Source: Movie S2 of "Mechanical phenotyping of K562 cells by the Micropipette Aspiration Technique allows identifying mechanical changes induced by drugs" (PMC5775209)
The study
The authors hold single, suspended human K562 erythroleukemia cells at the mouth of a glass micropipette, apply a sudden step of suction, and follow the part of the cell drawn inside (the protrusion) over time. They compare untreated cells with cells incubated for different times in OTC, a veterinary oxytetracycline formulation.

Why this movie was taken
It is one of several example movies of individual cells under suction. This cell was exposed to OTC for 9 h. Imaging is differential interference contrast (DIC) in transmitted light, with no fluorescent marker; grey levels show optical relief, not a particular molecule. There is a single panel: the rounded cell body is on the left and the pipette, seen as two dark parallel walls, is on the right. Images are 1 s apart, with playback accelerated; no clock is printed. Pipette inner diameters in the study were about 5-10 µm; the exact suction for this cell is not stated.

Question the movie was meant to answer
How does the position of the protrusion inside the pipette change with time in this cell, and what does its front look like?

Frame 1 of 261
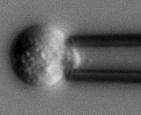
A single K562 erythroleukemia cell, a non-adherent blood-lineage cell, is held by suction at the mouth of a pipette. Its round shape is normally set by the actomyosin cortex, a thin contractile actin network anchored to the plasma membrane by linker proteins such as those of the ERM family. Folds and microvilli in the membrane store spare area, while the cytoplasm and the large nucleus resist and slow deformation. Suction pits a pressure difference against cortical tension and this internal viscoelasticity, so the advance of the protrusion reports how the cell yields, and perhaps whether its cortex remodels and pulls back. Nine hours in OTC could have altered any of these elements; oxytetracycline is known to inhibit mitochondrial translation, but one frame cannot show an effect.

The cell is already engaged with the pipette: a short, smoothly convex cap, roughly one pipette radius long, bulges into the lumen and appears to fill it. The rest of the body stays outside, nearly spherical and about 2.5 times the bore in diameter, so cortical tension still sets its shape. Granules, probably organelles or vesicles, texture the cytoplasm, but the nucleus is not resolved. No separate bleb is evident at the front, although DIC cannot reveal whether cortex lines the membrane there.

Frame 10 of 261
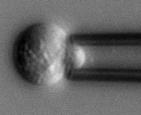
The cell holds, is suddenly loaded, and starts to yield. For the first 5 s or so neither the protrusion nor the body moves measurably. Then, between frames 6 and 8, the whole cell lurches toward the pipette: granules in the body and the protrusion's tip each jump inward by about 0.2-0.3 of a pipette radius, most of it in the first second for the body. By frame 10 the tip has gained roughly 0.4 of a radius, its front has filled out from a shallow cap into a fuller dome, and the body outside is nearly still and round again.

So abrupt and synchronous a shift of the entire cell most probably marks the suction step, with only a gentle holding pressure before it; cortex slowly giving way under a constant load should start more gradually, although no pressure trace confirms this. The quick initial gain would then be the elastic stretch of the cortex and unfolding of spare membrane, followed by slower creep. The front is smooth and looks free of granules, which fits either intact cortex-lined cytoplasm or a fluid-filled bleb lifting off the cortex. No retraction is visible, so nothing yet shows active cortical pull-back.

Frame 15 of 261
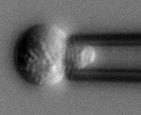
The front of the protrusion gives way locally, and the cell probably begins to bleb. Until frame 12 the dome creeps forward almost symmetrically. From frame 13 one side of the front pulls ahead while the opposite flank lags, and by frame 15 a rounded lobe narrower than the bore leads. The tip has gained nearly one pipette radius, almost all of it in the last 3 s and nearly half in the final second, so the advance is accelerating, while the body outside barely moves and stays round.

Uniform viscous creep should not break symmetry this way, so a weak patch probably failed: either linkers released the membrane from the cortex or the cortex itself tore, letting cytosol inflate the membrane. A curved line now bounds the lobe's rear, inside the protrusion; it could be cortex left behind, although DIC cannot identify actin, and a cytoplasmic fold or uneven flow of intact, cortex-lined cytoplasm remains possible. Nothing retracts yet.

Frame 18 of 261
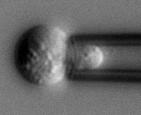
The lobe widens into the lagging side of the bore and becomes the new, nearly symmetric front of the protrusion, but its advance is slowing. The tip gains about 0.6 of a pipette radius, roughly half of it in the first second and progressively less in the next two. That fits a sudden local release followed by a new resistance, probably rising membrane tension as folds are used up, plus viscous drag of cytoplasm following through the mouth.

The curved boundary behind the lobe breaks up by frame 16 into patches that stay near its old position while the tip moves on, as cortex torn or left behind would do. In other blebbing cells, however, the old cortex usually takes longer to dissolve, so the line may instead have been a fold. Small dark granules or vesicles then shift forward and one nears the front, so cytoplasm is filling the lobe. The body stays round, its rear edging slightly toward the mouth, and there is still no retraction.

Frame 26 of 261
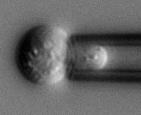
The protrusion settles into slow creep as the resisting forces come close to balancing the suction. Its tip gains roughly a third of a pipette radius in 8 s, most of it by frame 21, and then only inches forward while the front keeps a smooth, nearly hemispherical dome. Rising membrane tension and viscous drag could produce this slowing. A new actin cortex may also be forming under the lobe's membrane: in other blebbing cells, it starts to reassemble within tens of seconds of expansion, but DIC cannot show it here.

Cytoplasm keeps moving into the lobe. One granule comes into view behind the front at frame 19, and a second lies closer to the tip from frame 22. This makes a purely fluid-filled bleb less likely now, although it does not tell us how the lobe began. The rear of the body edges toward the mouth, so the cell is still feeding the protrusion. The front neither retracts nor breaks again, leaving active cortical pull-back undemonstrated.

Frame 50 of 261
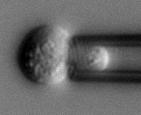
The protrusion stalls, so the cell's resistance now balances the suction. Its tip gains only about a tenth of a pipette radius by frame 33 and stands there until about frame 40. Then, once a slow drift of the whole pipette is allowed for, it seems to ease back by about as much by frame 50, a shift close to the limit of measurement. A purely liquid-like cell under constant suction above its yield threshold should keep flowing in. The plateau therefore suggests an elastic limit: taut membrane, a cortex rebuilt under the lobe, or perhaps a stiff nucleus hindering flow toward the mouth. If the slight back-creep is real, contraction of a new cortex may already be adding to the resistance. A fall in suction could also explain it.

The contents are still moving. The bright granule behind the front loses its distinct outline by frame 46, and granular texture gathers behind the tip, so organelles are rearranging in the lobe. In the body, a bright granule near the rear fades after frame 42 as others change shape or focus. This could be thermal or motor-driven motion, or slow flow. The front stays smooth and rounded.

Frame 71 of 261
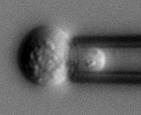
The cell clearly starts to take back part of what the suction drew in. The tip's position changes by less than a tenth of a pipette radius until about frame 57, then it withdraws toward the mouth by roughly 0.3 of a radius over the next 14 s, with the mouth position unchanged, so this is true retraction. A passive viscoelastic body under constant suction would creep or stop, not reverse, so the earlier plateau was probably not just a passive elastic limit. The likeliest motor is myosin II contracting an actin cortex rebuilt under the lobe's membrane, some 40 s after the front gave way. In other blebbing cells, a cortex reforms once expansion stops and is retracted over 1-2 min [PMC4632591]. A fall in suction remains possible without a pressure trace, and DIC shows neither actin nor myosin.

The front stays smooth and rounded as it recedes. A granule that becomes distinct behind it at frame 57 drifts slightly mouthward, suggesting that cytoplasm is pushed back with the membrane. The body outside shows no measurable swelling, as expected for so small a returned volume.

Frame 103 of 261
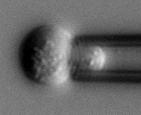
The cell keeps taking back its protrusion, but more slowly than before, so contraction and suction are probably approaching a new balance. Allowing for drift of the whole pipette, the tip recedes toward the mouth by about 0.3 of a pipette radius, nearly all of it by frame 92, and then almost stands still. The front does not clearly bulge or break again. The rear of the body edges outward by about 0.1 of a radius, more than the returned volume alone should cause, so the whole cell seems to ease slightly out of the pipette too. A slow, sustained pull-back that tails off fits myosin II working in a rebuilt cortex until cortical tension and suction match; a drifting pressure could look the same.

Organelles meanwhile crowd the front. At frame 71 the cap was mostly smooth with a granule cluster behind it, but from about frame 87 granules mottle it almost to the membrane. The lobe is therefore now filled with ordinary cytoplasm rather than clear fluid, perhaps because shrinkage packs its contents forward, though changing focus may add to this. The body stays round, and its granules rearrange without any clear directed flow.

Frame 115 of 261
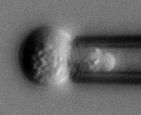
The cell's front fails a second time, and it now pushes out a clear bleb. A small bump appears off-centre on the front by about frame 105 and grows at a fairly steady pace until the tip has gained roughly 0.8 of a pipette radius. Between frames 113 and 115 the bump mainly widens, taking up most of the bore. The new lobe is smooth and free of granules, while the granular old front stays in place behind it, as expected if membrane peels off a cortex that lets cytosol through but holds organelles back. A small tear in that cortex is also possible, and DIC cannot show actin.

The balance suggested at frame 103 was therefore short-lived. Contraction of a rebuilt cortex probably raised the stress on its membrane links until a weak patch gave way. A fresh failure after the retraction makes a simple, lasting fall in suction less likely, although fluctuating pressure remains possible. By frame 115 the old front loses its bright rim, probably because cytosol now lies on both sides of it.

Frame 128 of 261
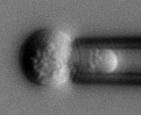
The new bleb finishes inflating and stalls. It spreads across the bore by about frame 119, becoming a nearly symmetric dome, and its tip gains only about 0.2 of a pipette radius, nearly all by frame 121. It then holds. As the freed membrane reaches the glass, its tension and the slow supply of cytosol through the old cortex probably check further growth. New actin may be starting to line it, but there is no retraction yet to show that.

The old front thins from a bulky granular cap into a faint, flatter band that stays near its original place for the whole 13 s. This supports membrane peeling from a persistent, sieve-like cortex, which in other blebbing cells takes tens of seconds to dissolve. By frame 128 fine granules mottle the space just ahead of the band, so small organelles may be starting to pass through as it loosens, although a focus change could add to this. The foremost cap remains smooth.

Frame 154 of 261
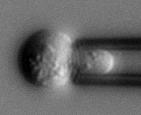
The cell pulls its protrusion back a second time, probably because a new actomyosin cortex has formed under the bleb membrane and is contracting. The tip holds until about frame 137, then recedes steadily by roughly 0.4 of a pipette radius and is still withdrawing at frame 154. The withdrawal builds up gradually, without a jump. It starts some 15-20 s after inflation ended, sooner than after the first failure, and fits other blebbing cells, in which a cortex reforms after expansion stops and is then retracted over 1-2 min [PMC4632591]. The front stays smooth and dome-shaped.

The old front shifts toward the mouth by a similar amount and, from about frame 141, breaks into a few clumps. That fits a former cortex being dismantled and carried back with the cytoplasm, although DIC cannot distinguish it from trapped organelles. The rear of the body edges away from the mouth as the tip recedes, by more than the returned volume alone should cause, so the whole cell may be easing outward. Lower suction could also do this, but the repeated failure-and-retraction sequence favours cortical renewal.

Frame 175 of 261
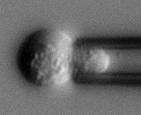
The cell keeps hauling its protrusion back at a nearly constant rate, so the contractile force still exceeds the suction. Allowing for pipette drift, the tip recedes by another 0.5 or so of a pipette radius in 21 s, about the pace set before frame 154, and has not clearly slowed. The cell has now recovered roughly three-quarters of what the second failure gained, a much larger share than the two-fifths or so it took back after the first. Steady shortening fits myosin II in a rebuilt cortex working against viscous drag; a gradual fall in suction could mimic it.

The clumps left where the old front was travel mouthward with the tip, though slightly less far, and the lower one loses its outline by frame 175. Granular texture also reaches further into the cap. The lobe is therefore shortening as a cytoplasm-filled unit while the remaining cortex or trapped organelles disperse. The front stays smooth and unbroken. The body's rear moves away from the mouth by about 0.15 of a radius, again more than the returned volume explains, so some easing out of the whole cell continues, though more slowly than before.

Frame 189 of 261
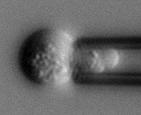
The cell's front fails a third time. Its pull-back first almost stops, adding only about 0.1 of a pipette radius by frame 184. Between frames 184 and 187 a smooth bleb bursts from one side of the front, next to the pipette wall, while the other side still shows the old rim. By frame 189 the bleb has widened over most of the bore and the tip has gained about 0.9 of a pipette radius, faster than in the second failure. The rear of the body edges toward the mouth.

The exposed old front recoils slightly mouthward as the bleb grows, while granular clumps behind it move forward, squeezing the granular zone into a narrow band. Detached membrane would relieve the cortex of suction and let it contract, while inflowing cytosol carries organelles against it; DIC cannot confirm actin.

Failures now recur roughly every 80-90 s, each after retraction. This favours repeated cortical rebuilding and contraction overloading weak links, although a fluctuating pressure is not excluded.

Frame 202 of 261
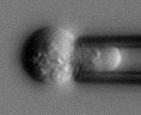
The third bleb finishes inflating and stalls, as the second did. It spreads into the side of the bore that had lagged, and by about frame 195 it forms a nearly symmetric, smooth dome. Allowing for slight drift of the pipette, the tip gains only about 0.1 of a pipette radius, mostly by frame 193, and then barely creeps. The detached membrane has probably become taut against the glass, while cytosol can no longer enter quickly enough to drive it further.

The suction has not stopped drawing the cell in, however: the rear of the body keeps edging toward the mouth, and the granular band behind the bleb eases forward by a small fraction of a radius. The band also fades, and its lower clump loses its outline from about frame 198. This repeats the earlier thinning and fits an old cortex disassembling as the organelles packed against it disperse, although a focus change could contribute. The cap itself remains largely free of granules.

The front does not retract. Since pull-back after the second bleb began only 15-20 s after inflation ended, this pause is consistent with a new cortex still assembling, which DIC cannot show.

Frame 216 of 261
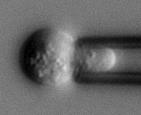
The cell begins a third pull-back, and unlike the second it starts with a jerk. The tip holds until frame 207, some 12-14 s after inflation ended. Over the next 3 s it drops back by nearly 0.3 of a pipette radius while the granular remnant of the old front and the rear of the body shift outward with it, the mouth staying put. After about frame 210 the withdrawal settles to about half that speed, still roughly twice the pace of the second retraction, and by frame 216 the tip has lost about 0.55 of a radius.

Contraction of a new cortex should build up gradually, as in the second retraction. A sudden recoil of the entire cell looks more like elastic rebound after a small drop in suction, or a patch of cell surface letting go of the glass; without a pressure trace these cannot be separated. The steadier withdrawal that follows fits a new cortex joining the contractile network further back. The remnant moves mouthward by nearly the same distance as the tip throughout, so the bleb is carried back almost as a unit and most shortening lies behind it, along the protrusion's sides and at the mouth, or comes from the whole cell easing out. The smooth, intact front shows that the membrane attachments are holding for now.

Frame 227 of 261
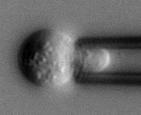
The cell keeps pulling its protrusion back, so contractile force still outweighs the suction and the third bleb has probably been fully taken over by a working cortex. The tip recedes by about 0.5 of a pipette radius in 11 s, at much the same pace as just before frame 216 and with no slowing. The cell has now recovered practically everything this failure gained, a larger share than after either earlier one.

The granular remnant of the old front moves mouthward almost as far as the tip and becomes fainter, so shortening still occurs mainly behind it, probably by myosin II acting along the protrusion's sides and near the mouth. The rear of the body again edges outward more than the returned volume explains, so some whole-cell easing continues.

The front stays unbroken but becomes slightly lopsided, one flank sloping back further. Its new cortex may be contracting unevenly, or adhering unequally to the glass; falling suction alone would not readily skew it.

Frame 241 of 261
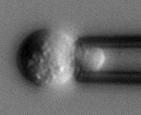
The cell keeps pulling back and now overshoots: the tip recedes by another 0.4-0.5 of a pipette radius, taking it behind where it stood when the third bleb formed. Contraction can therefore recover more than one failure's gain. The pace is about a third slower than before frame 227, perhaps because actomyosin is nearing its balance with the suction, although it has not stopped.

The shortening also shifts forward. The faint granular patch near the mouth, probably the remains of the old front, moves less than half as far as the tip, so the former bleb is now compacting rather than being carried back as a unit. That would fit a maturing cortex contracting beneath its own membrane. The front stays intact but more skewed, one flank sloping back behind a broader bright rim, again suggesting uneven contraction or glass adhesion.

The body's rear edges slightly outward, so some whole-cell easing persists; falling suction could still contribute to the withdrawal.

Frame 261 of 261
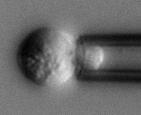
The cell's pull-back is running down, so cortical contraction and suction are probably approaching balance again. The tip recedes by only about 0.15-0.2 of a pipette radius in 20 s, roughly a quarter of the pace before frame 241, with little net change after about frame 254-258. As before the second and third failures, retraction slows near its end, but no fourth bleb appears. Recording stops about 75 s after the third failure began, just short of the earlier 80-90 s spacing, so stable holding and an imminent break cannot be distinguished.

The front stays intact but ends blunt and angular, with one flank nearly straight. A membrane under uniform tension should round up, so uneven cortex or glass adhesion probably persists. Fine texture in the cap by frame 258 suggests cytoplasm has filled the former bleb, though focus may contribute.

Across the movie, three failures, each followed by retraction, favour repeated cortical renewal over passive creep. Without a pressure trace or untreated cell here, neither fluctuating suction nor an OTC effect can be judged.

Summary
A suspended K562 cell resists suction with its contractile actomyosin cortex, the membrane attached to it, and viscous cytoplasm. Here the cell did not simply creep inward. At about 6 s the whole cell lurched toward the pipette, probably marking the suction step. Its front gave way locally at about 12 s, and the protrusion grew from about one pipette radius to just over three by 25 s and nearly stalled. It eased back slightly from about 40 s and clearly from 56 to 91 s. The front failed again at about 104 s, pushing out a smooth, granule-free bleb that stalled by 120 s and was retracted from 136 s. A third, faster failure came at about 183-186 s. Retraction from 206 s began with a sudden outward jerk of the whole cell, then ran more slowly until about 255 s, leaving the protrusion about two radii long. The likeliest cycle is that membrane detaches from cortex or cortex tears, cytosol inflates a bleb, new cortex forms beneath it, and myosin II contracts until a weak patch fails. The authors' caption likewise attributes the forward steps to blebbing and the slow retraction probably to cortical actin re-assembly. Actin, myosin and pressure were not shown.

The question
The movie answers this clearly for position and partly for the front. The protrusion advances in three jumps (frames 13-18, 105-119 and 184-193), each followed by a near-stall and then retraction (clear over frames 57-92, 137-184 and 207-258). The peaks reach about 3.2, 3.7 and 3.8 pipette radii, so net gain between them is small. The front is usually a smooth dome. During jumps it becomes a one-sided lobe that spreads across the bore, and the last two leave the granular old front behind (frames 115-128 and 189-202). It ends blunt and skewed. The authors' untreated example cell, by contrast, only advances, with a smooth front and no retraction. One cell of each kind cannot show that OTC causes the difference, and whether cortex lines the front cannot be seen.

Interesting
First, recovery strengthened with each cycle. Clear retraction began about 30, 15-20 and 12-14 s after inflation slowed or ended, and took back about 0.8, 1.0 and 1.75 radii, or roughly 40, 85 and 160% of each failure's gain. The cell may be reinforcing its cortex under load, for example through RhoA and myosin II. In the study's 16 h OTC cells, protrusions oscillated at constant suction, with the body's rear easing in and out in the movie I checked, and blebbistatin turned such oscillation into continuous growth; so neither retraction nor whole-cell easing needs a pressure change. My confidence is still low to moderate, because the third retraction's abrupt start suggests a pressure drop or release from the glass. Blebbistatin on a cell like this one, with logged suction and a myosin reporter, would test it.

Second, the old front seems to act as a sieve, holding granules back while clear material fills the bleb, then fading over tens of seconds. I am fairly confident of the separation, less that actin causes it. LifeAct plus a membrane dye and tracers of different sizes would show what passes.

Third, all three failures began on the same side of the front, two of them against the same wall. A lasting weak spot in the cortex, or an uneven pipette, could explain this; rotating the pipette between failures would separate them. The last retraction also first shortened the protrusion behind the bleb, then compacted the bleb while its front skewed. Contraction may be regional, or glass adhesion uneven. Confidence is low; imaging cortical flow in passivated and uncoated pipettes would help.

